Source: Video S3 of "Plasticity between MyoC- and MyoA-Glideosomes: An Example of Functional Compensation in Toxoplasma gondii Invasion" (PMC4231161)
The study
The authors tag, delete or deplete parts of the glideosome, the actin-myosin machinery lying between the plasma membrane and the inner membrane complex of this intracellular parasite. They test growth, gliding, host cell invasion and egress (exit from the infected cell).

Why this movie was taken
It is the untreated condition of an induced egress assay. In the GAP45-iKO strain the gliding-associated protein GAP45 is under a Tet-regulated system: adding anhydrotetracycline (ATc) shuts it off. Here there is no ATc, so GAP45 is expressed. Egress is stimulated with the calcium ionophore A23187; when it was added relative to the first frame is not stated. Single greyscale panel, apparently transmitted light (mode not stated), no fluorescent marker. The parasites are tachyzoites in a host cell layer; host cell type is not given for this movie (the lab used human foreskin fibroblasts and Vero cells). Caption: two frames per second, played at 50; some file frames are repeats. Printed clock (min:s) 00:00 to 10:00. Scale bar 10 µm.

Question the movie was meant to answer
Do the parasites respond to the stimulus, and if so how, when and where do they move?

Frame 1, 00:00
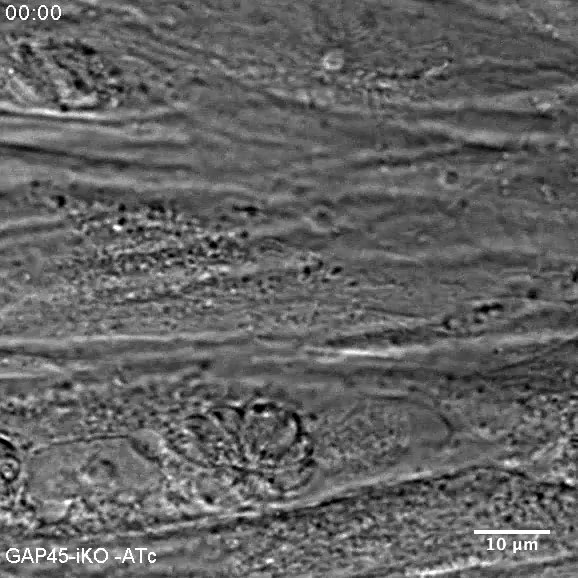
A clone of *Toxoplasma* tachyzoites sits inside a parasitophorous vacuole in an elongated host cell, still arranged as a rosette. Their rounded outer ends bulge around the margin, and their bodies converge on a granular centre, probably the residual body that links sister parasites after division. The rosette spans about 20 µm and lies beside a large smooth oval with an inner body, probably the host nucleus and nucleolus. Curved outlines cut off at the field's edge may belong to another vacuole.

From other work, a rise in parasite calcium triggers microneme secretion, which releases adhesins and a perforin-like protein that helps break the vacuole membrane. It also activates motility: myosin A, held between plasma membrane and inner membrane complex by GAP45, drives actin and its coupled adhesins rearward, so the parasite glides forward. A23187 bypasses the natural egress cues by raising calcium directly. Without ATc, GAP45 is made, so this control tests whether parasites with an intact motor anchor answer that signal by leaving.

At present the vacuole looks compact and the rosette ordered, with no parasite visible outside it. That fits a pre-egress state, but one still frame cannot show whether ionophore has arrived or calcium signalling has begun.

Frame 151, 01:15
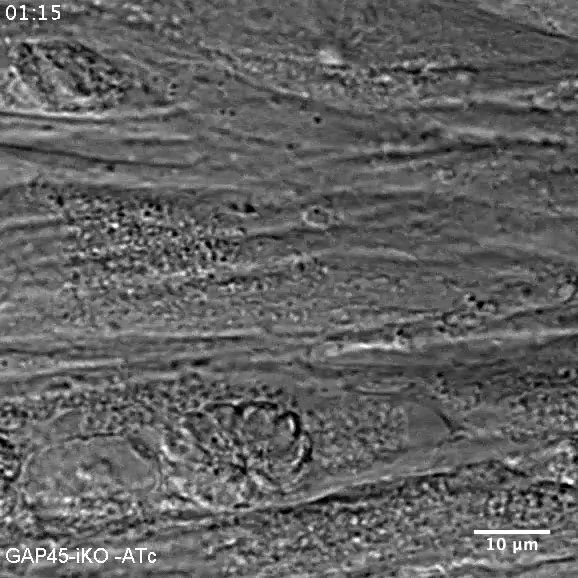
The parasites have not begun to leave: over these 75 seconds the rosette stays closed, its rounded outer ends still pack the vacuole margin, and no tachyzoite lengthens, swings round or crosses into the host cytoplasm. The small shifts in their outlines are no larger than a slight refocus would give. The motor is therefore not yet producing visible gliding. The ionophore may have only just arrived, or calcium may be rising and micronemes secreting without any sign in transmitted light. In other work, A23187 lyses nearly all wild-type vacuoles within two minutes (PMC3510250), so a delay this short does not suggest a defect.

The host cells change somewhat more. Their cytoplasmic granules, partly drawn out in streaks at first, gradually look rounder and more beaded, and the nucleus beside the vacuole looks mottled, its nucleolus less distinct. A23187 also raises host calcium, which can fragment and swell mitochondria, so this may be an early host response, but a change in focal plane could explain much of it.

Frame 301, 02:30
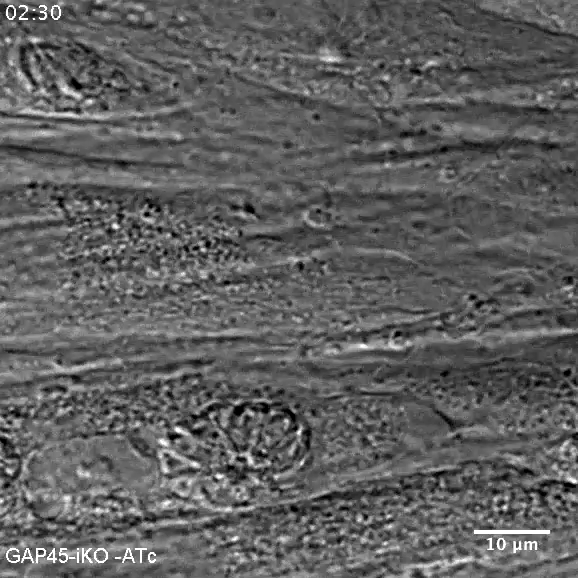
The tachyzoites still have not left, but the clone is probably beginning to respond. Until about 01:52 the rosette barely changes. Over the next 40 seconds its broad, rounded profiles give way to narrower, sharply edged ones converging on the centre, and slender wedges stand out on the side facing the host nucleus. The far margin holds its place and no parasite crosses it, so this is rearrangement inside the vacuole rather than gliding out.

Calcium-driven shape change or first motor activity, with sisters tilting and separating, could produce this. So could parasites rolling through the focal plane. Secreted perforin-like protein may be making the vacuole membrane leaky, but nothing here reports that.

In another host cell, the granular oval at the upper-left edge now resolves into parallel elongated bodies, probably tachyzoites of a second vacuole. Change in both at about the same time would suit a shared stimulus, although a focus drift could contribute.

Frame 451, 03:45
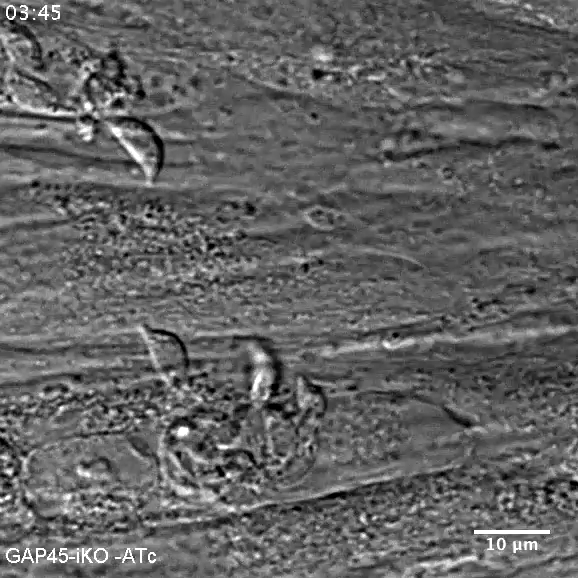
The parasites are now egressing: with GAP45 present, tachyzoites answer ionophore by driving out of both vacuoles. Until about 03:07 most of the rosette holds together while sisters nearest the host nucleus rearrange, which supports an early response there. By 03:33 a slender tip reaches past the vacuole margin, and within the next 12 seconds the fan breaks up and three parasites project on the same side, at separate points. The second vacuole is confirmed: its parasites shift by 03:19, one pushes out at 03:33, and by 03:45 a crescent extends across the host-cell border. Such close timing fits a shared calcium signal.

The middle parasite, curved and narrowed where it leaves the vacuole, looks as if it is squeezing through a tight opening. Myosin A pulling adhesins rearward probably supplies the force, with perforin-like protein weakening the vacuole membrane beforehand, though neither is visible. Several bodies remain inside, so exit is staggered. Only the ATc-treated movie can test whether GAP45 is required.

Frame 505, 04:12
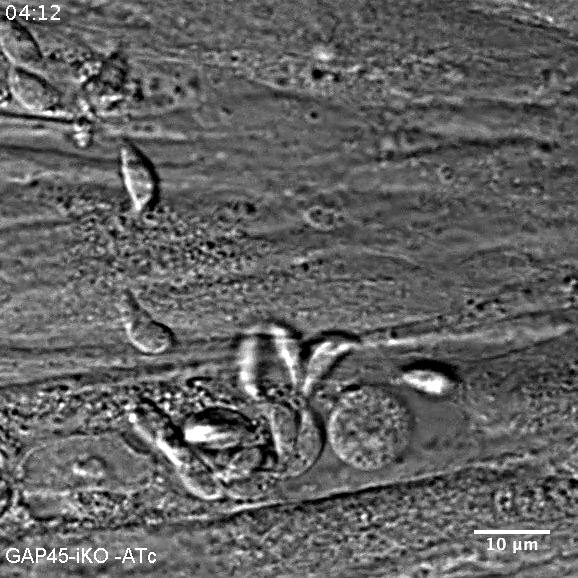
The clone is now dispersing, the infected host cell is giving way, and the first tachyzoite out is probably invading a neighbouring cell. Between 03:54 and 04:03 sisters push out of the vacuole side by side and one heads away from the clone, covering roughly 8 µm in the next 9 seconds. Myosin-driven gliding would account for that speed. Others fan out from a shared narrow point, with bodies still tapering to it from within, so several probably use one breach.

The first parasite out meets the adjacent host cell's border at about 03:48 and works a narrow front past it, while its broad rear stays outside. The kink between the two parts stays at that border. In other work, a constricted body marks a parasite leaving one cell or entering the next (PMC3510250), squeezed as it pulls itself through a ring-like junction (PMC6893294); sliding beneath the cell's edge could look similar.

The crescent from the second vacuole clears its host border by about 03:51, then nearly stalls, and two sisters remain inside, so exit stays staggered. Beside the emptying vacuole, a faint granular area becomes a sharp sphere about 11 µm wide. It is probably the infected cell's nucleus rounding up as its membrane and cytoskeleton fail, although a swollen bleb is possible. If so, the oval I called its nucleus may belong to a neighbour.

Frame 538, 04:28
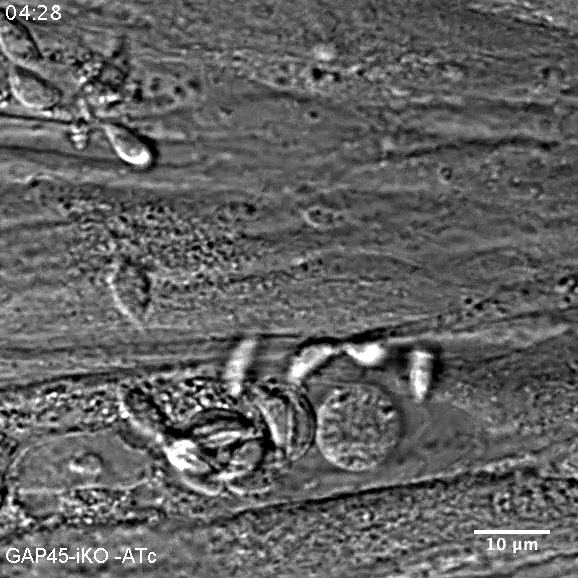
One tachyzoite now completes its probable entry into a neighbouring host cell, while most others spend these 16 seconds turning. The first out of the rosette, its front already past the neighbour's border, drives forward about 4 µm from about 04:18. The kink passes to its rear and the trailing end crosses the border by about 04:27, some 40 seconds after the tip met it. Its body is broad again once past, as expected after squeezing through a junction, though gliding beneath the cell would look much the same.

The two sisters that shared the narrow exit clear it between 04:12 and 04:18. One arcs aside, while the other stands up, then swings through roughly a half-circle about the end touching its sister. The earlier fast mover stops travelling and pivots from lying along the host cell to nearly crosswise. This resembles the circling and twirling described in other gliding studies, where motor-driven adhesins pull on a limited patch of substrate; rotation about a passive attachment could contribute. The second-vacuole crescent, stalled before, moves about 5 µm back toward its vacuole.

Egress remains incomplete. One sister stays upright at the margin, and several bodies persist inside, slightly rearranged. The granular sphere keeps its size but shifts toward the partly emptied vacuole, perhaps because support there has been lost.

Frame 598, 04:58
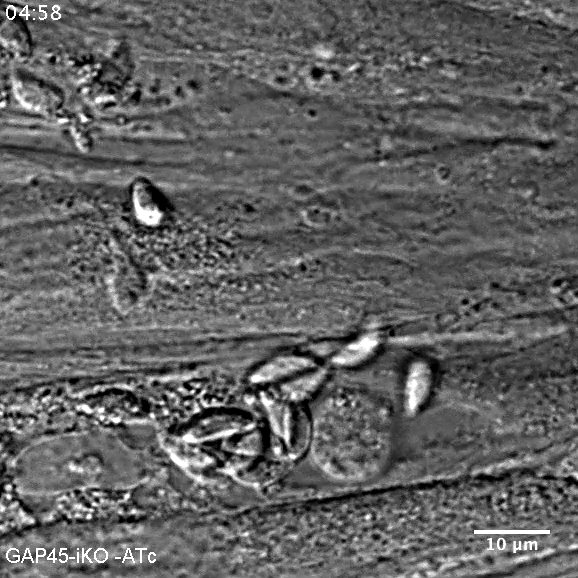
The emptying clone is still losing members, while the parasites already out use their motility mostly to reorient and make short, uneven moves. A tachyzoite reaching from the vacuole toward the large oval nucleus has pulled clear by about 04:48 and now lies alone in the granular cytoplasm, some 8 µm from the nearest sister. It leaves roughly opposite the main exit, so the parasites probably breach the vacuole at more than one place. Several sisters stay inside with little rearrangement.

The parasite that probably entered the neighbouring cell hardly moves, and its outline steadily weakens while those outside stay sharp. This suits a body now surrounded by host cytoplasm, although sinking beneath the cell could also dim it.

Just outside the vacuole, the upright sister drops flat within 5 seconds, then slides alongside its neighbour. The third rotates until one end reaches the host border, while the fourth mainly tilts. The second-vacuole crescent swings away from its siblings, moves about 7 µm and then foreshortens, probably tipping upright. Glide, pivot and pause suit a working motor gripping through intermittent adhesions, although passive tipping could contribute.

The granular sphere edges closer to the vacuole and its outline softens, which could mean further host collapse or slight defocus.

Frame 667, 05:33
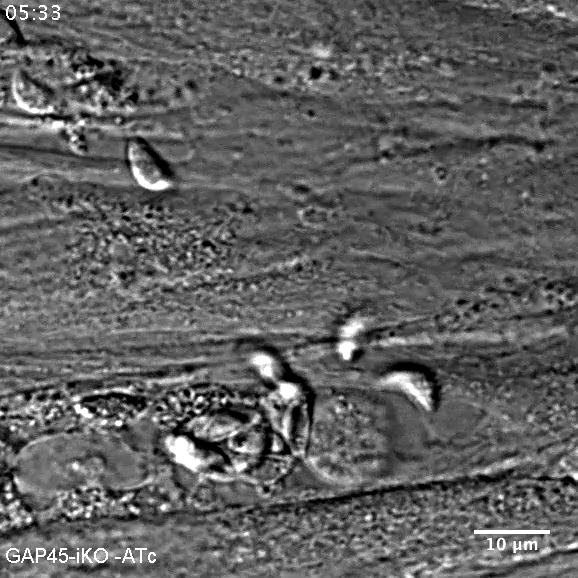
The egressed tachyzoites still have working motors, but most of their effort goes into pivoting, with only brief glides. The one at the host border crosses it by 05:10, travelling roughly 6 µm in 6 seconds, then returns by 05:16. It then swings about its end nearer the vacuole, with the other end blurred, probably lifted. This resembles twirling: an adhesin patch grips at one pole while actomyosin drives the body around it, although passive sway on a tether could contribute. The parasite beyond the granular sphere turns into a tilted crescent by 05:21, then holds.

The parasite that probably invaded the neighbour keeps fading until, by 05:33, it can hardly be told from the granules around it. It was not seen to come back out, so an intracellular position is likely.

The second-vacuole crescent glides about 5 µm back toward its siblings by about 05:10, then pauses lying lengthwise, which supports its earlier foreshortening being a tip upright.

Of the two sisters at the main exit, one stays bent over its neighbour until 05:27, then rears up within 6 seconds. Meanwhile a tachyzoite bulges at the opposite margin, facing the large oval nucleus. This may be another exit there, but it has not pulled clear, and several sisters remain inside. From about 05:20 a faint smooth oval appears beyond the granular sphere, perhaps another nucleus or a swelling host bleb.

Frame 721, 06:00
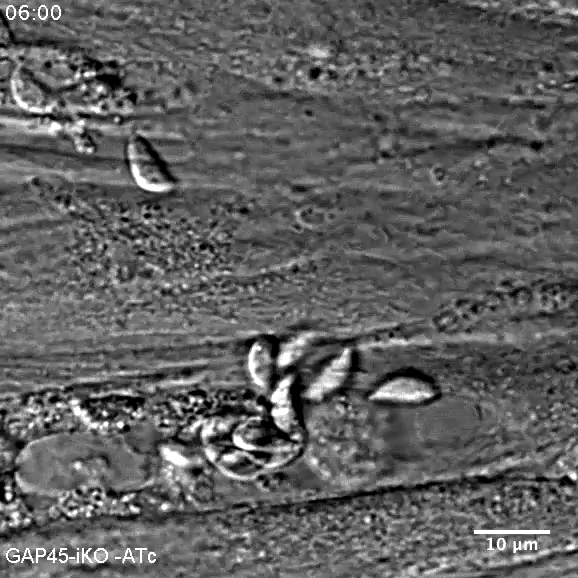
Egress has sped up again at the main exit, after the pivoting that dominated earlier. A tachyzoite crowded into the exit beneath the reared sister, probably one that lined the vacuole until about 05:43, pushes forward as a pointed tip by about 05:50 and by 06:00 lies outside. Behind it, a tachyzoite still lining the vacuole wall beside the granular sphere now reaches through the exit, narrowed as if squeezing, which supports repeated use of one breach. Between 05:55 and 06:00 the bodies still inside swing into a tight whorl. They are probably gliding against each other or the vacuole wall, though recoil as sisters leave could contribute. The tachyzoite facing the large oval nucleus now looks separate from them, but whether it has fully exited is unclear.

The parasite at the host border tips upright by 05:42, then moves back about 6 µm to lie beside the exit. Dispersal is therefore not simply outward. Beyond the sphere, another parasite mainly settles flat, and the second-vacuole crescent stays still, so pauses persist despite a working motor. The smooth oval beyond the sphere is now sharp and about 9 µm long.

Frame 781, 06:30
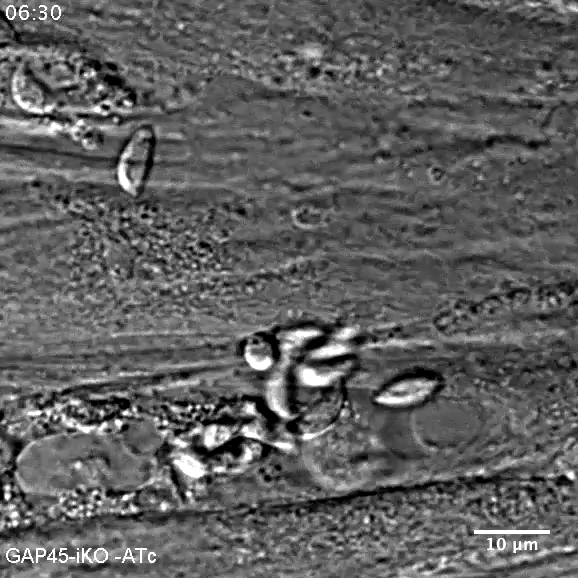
The clone inside the vacuole is coming apart, and another sister glides out beside the main exit. The tachyzoite reaching through the exit clears it by 06:15. The whorl opens by 06:10, laying one sister lengthwise with its tip toward the granular sphere. It moves about 5 µm in the next 5 seconds and lies free of its siblings by 06:19. After a brief pause it bends along the sphere, forming an arc by 06:30. Such a fast, curved run suits myosin-driven gliding, and its emergence so close to the exit suggests a breach that has widened. The vacuole's rounded contour is lost as its contents thin out, probably a collapse, while the remaining sisters bunch toward the large oval nucleus.

Outside, bursts of motility remain unsynchronised: one exited parasite sways with a blurred end, and between 06:25 and 06:30 its neighbour tips almost end-on while the cluster rearranges. The second-vacuole crescent pivots between 06:04 and 06:15 without travelling, then stops. At least one sibling there has still not left.

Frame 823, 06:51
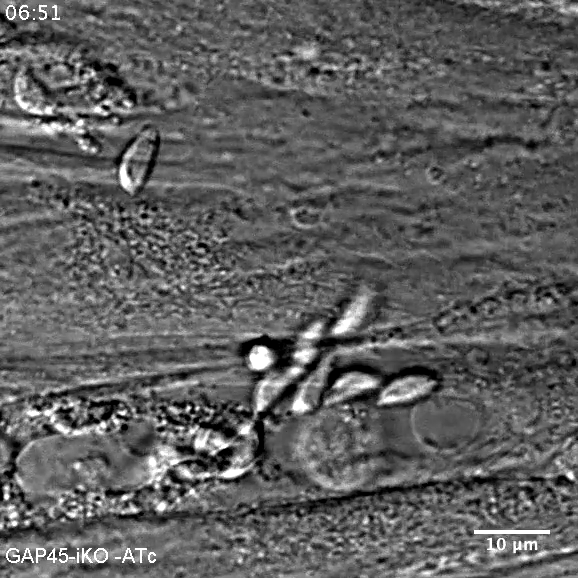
The exited parasites are still motile, but they are mostly swinging and tipping around the main exit rather than dispersing. The sister that had arced along the granular sphere straightens by 06:33 and draws in beside the cluster by 06:37, moving only a few micrometres. Another extends past the host border between 06:37 and 06:43, then sways with its far end blurred, probably lifted while the near end stays attached. Between 06:48 and 06:51 an end-on parasite drops out of that posture, and the nearby sisters now lie flat in a fan. Intermittent adhesin grip driven by myosin would produce this, though the flattening could be passive.

Inside, the remaining tachyzoites gather from a loose group into a ring by 06:40, then rearrange without any clearly leaving. Their rounded margin returns, so my inference of vacuole collapse was premature: a bounded space, or at least a confined group, persists.

The second-vacuole crescent stays parked, and its remaining sibling barely changes.

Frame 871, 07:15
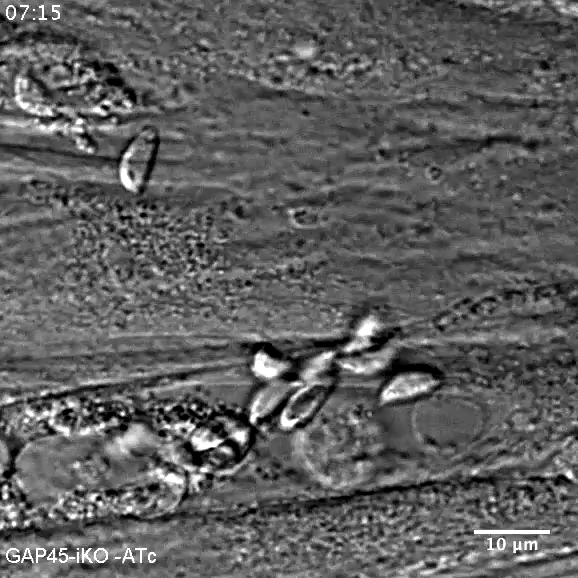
Egress now proceeds on the side opposite the main exit: between 06:51 and 06:58 a tachyzoite pushes out of the confined group along the large oval nucleus, in the granular cytoplasm. By 07:15 it is a curved body beside that nucleus, nearly 10 µm from the remaining sisters, supporting a second breach. A fast start followed by slow reorientation fits myosin-driven gliding that stalls among organelles; whether it has crossed the host plasma membrane is unclear. A bright, blurred body also appears over the nucleus by 06:55 and stays, probably another tachyzoite with one end raised. The sisters left behind form a tighter, smaller group with a rounded edge.

At the main exit, a parasite lying along the granular sphere swings upright by 07:03, draws away from it by 07:10 and lies crosswise against the cluster by 07:15, so its motor probably still works. The one past the host border keeps swaying, while the end-on parasite tilts partly over and then holds.

The second-vacuole crescent remains parked.

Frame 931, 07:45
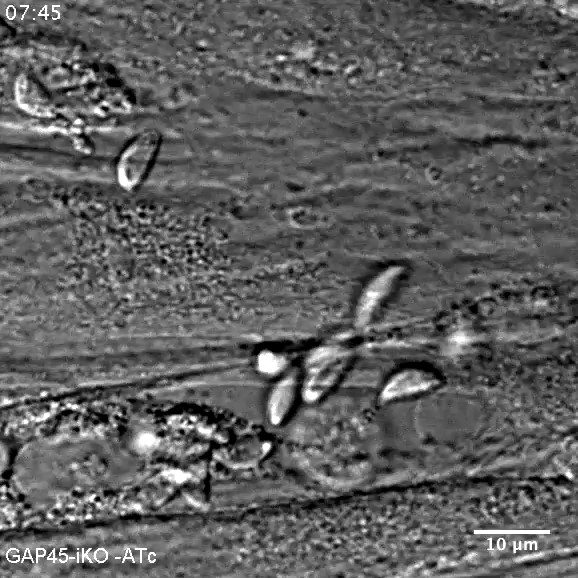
Egress through the second route has now broken open the confined group. Between 07:19 and 07:25 the tight cluster comes apart and bodies shift several micrometres into the granular cytoplasm beside the large oval nucleus, where they lie crossed by 07:30 and then barely move. At the end facing the granular sphere, a clear, rounded body with one bright tip stays behind, more likely another tachyzoite than empty membrane. The burst followed by arrest fits motor-driven exit into cytoplasm that obstructs gliding, or into an intact host plasma membrane.

At the main exit, one sister finally disperses: it leaves the cluster at about 07:19–07:25 and glides along the host border, covering roughly 12 µm by 07:45. It tips end-on by 07:40, then blurs, so it has probably lifted off the substrate. Its neighbour, still touching the border by one end, lowers its raised end between 07:25 and 07:40, then swings. The others mostly reorient in place, and the second-vacuole crescent stays parked.

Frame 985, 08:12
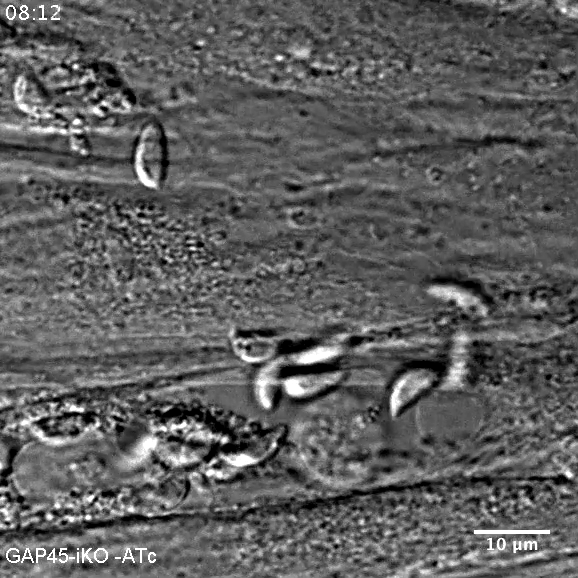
The motors of the exited parasites are probably still active, and this interval turns several raised bodies into flat, reoriented ones. The tachyzoite past the host border stays raised and swaying until 07:58, drops flat as a crescent by 08:03, pauses, then moves about 5 µm along the border by 08:12. A pivot, settling and then a run suit adhesins gaining a longer grip on the substrate. The end-on parasite at the main exit also lies down by 08:03, and two sisters beside it swing nearly parallel to the border. The far parasite tips from end-on into a blurred, elongated body, still partly lifted.

Inside, the clear, rounded body left at the end of the group proves to be a live tachyzoite: it becomes pointed and curved, reaching toward the granular sphere by 08:12. The crossed bodies by the large oval nucleus also shift, so their arrest was temporary, though the yielding host could move them passively.

The second-vacuole crescent, long parked, stays flat but swings through a modest angle and shifts about 2 µm; its sibling stays inside.

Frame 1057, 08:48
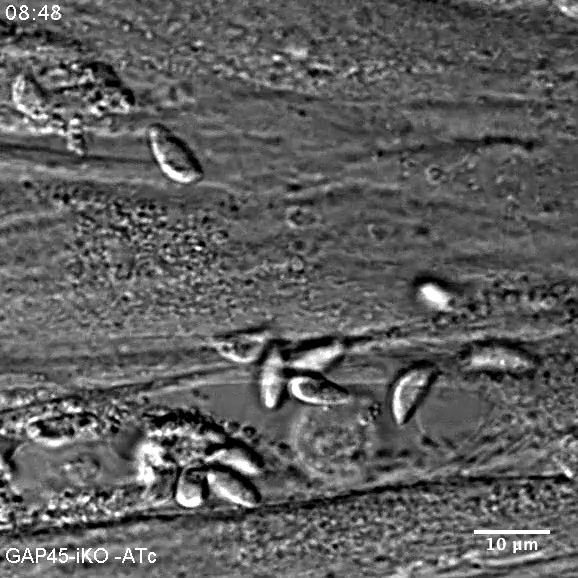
Motility has resumed inside the infected cell: the pointed tachyzoite doubles back instead of escaping. It bends sharply toward the nearer host border by 08:18, separates from the sister lying behind it and reaches a thin, strongly curved extreme beside the granular sphere by 08:24. By 08:30 a crescent, probably the same parasite, lies back along that border. Such a rapid, tight turn suits myosin-driven gliding redirected by a barrier, perhaps host plasma membrane or remaining cytoskeleton, although elastic recoil could contribute. By 08:48 three sisters fan out there, so the second route is not yet a clean exit.

Outside, motors still mostly reorient bodies. The crescent past the host border rears up by 08:30 and stands end-on by 08:42, the far parasite swings nearly parallel to the border, and the second-vacuole crescent pivots. The main-exit cluster only tilts, and the second-vacuole sibling stays inside.

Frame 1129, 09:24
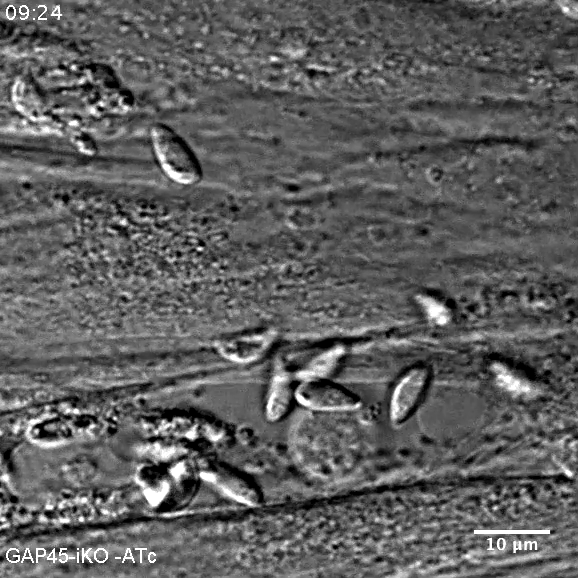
The sisters still inside the infected cell make one more burst of movement, then largely stall. By 08:54 the bent tachyzoite's place is taken by two bodies side by side, and by 09:00 they have coiled together. Between 09:00 and 09:06 the upper sister of the fan disappears from its place, while a blurred, elongated body appears toward the large oval nucleus. They may be the same parasite, gliding back and lifting out of focus, but the link was not seen. From 09:12 a thin, rounded outline about 7 µm wide encloses or overlies bright lobes. This is probably remaining vacuole membrane or a host bleb, either of which could trap parasites despite a working motor. The lowest sister never leaves its place.

Outside, the end-on parasite past the host border tilts and sways, while the far one swings back and forth, ending strongly reoriented, with little travel. The main-exit cluster holds until 09:18, then shifts 1–2 µm together, suggesting passive displacement; a refocus then sharpens outlines too. The second-vacuole crescent stays parked.

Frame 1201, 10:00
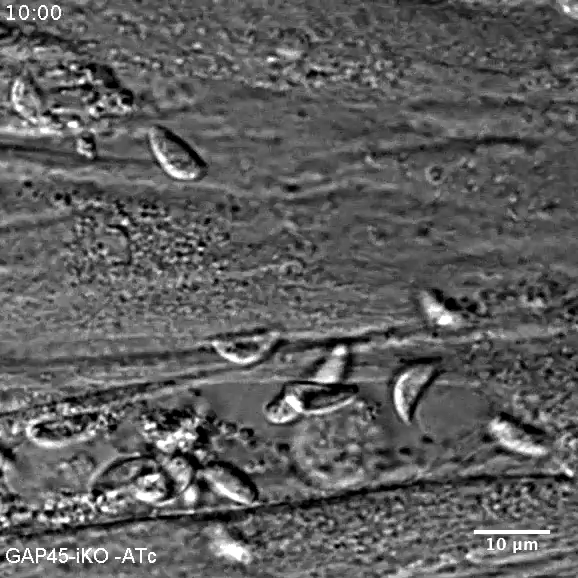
Egress resumes in the last seconds, so the stall I reported was only a pause. A blurred, elongated tachyzoite emerges beneath the lowest sister at about 09:42, straddles the nearer host border by 09:54 and lies roughly 5 µm beyond it at 10:00. It is probably gliding out over or through the host membrane, on the side opposite the main exit. Between 09:48 and 10:00 the coiled group also opens, and one sister stretches flat across the large oval nucleus. The granular cytoplasm is briefly drawn into strands, then clumps, probably dragged by these parasites. The rounded outline shrinks with the uncoiling, so it may have been a curled tachyzoite. At that nucleus's far end, a bright, blurred body appears at about 09:39 and has gone by 10:00, perhaps a parasite from a vacuole just beyond the field.

Outside, the far parasite swings and moves about 8 µm by 09:42, then settles. Another turns from oval to crescent in place, suggesting rotation about its long axis. The second-vacuole pair barely changes.

With GAP45 present, the parasites therefore respond within minutes: staggered exit through several sites, one probable invasion of a neighbouring cell, then short, poorly sustained motility, with a few still inside.

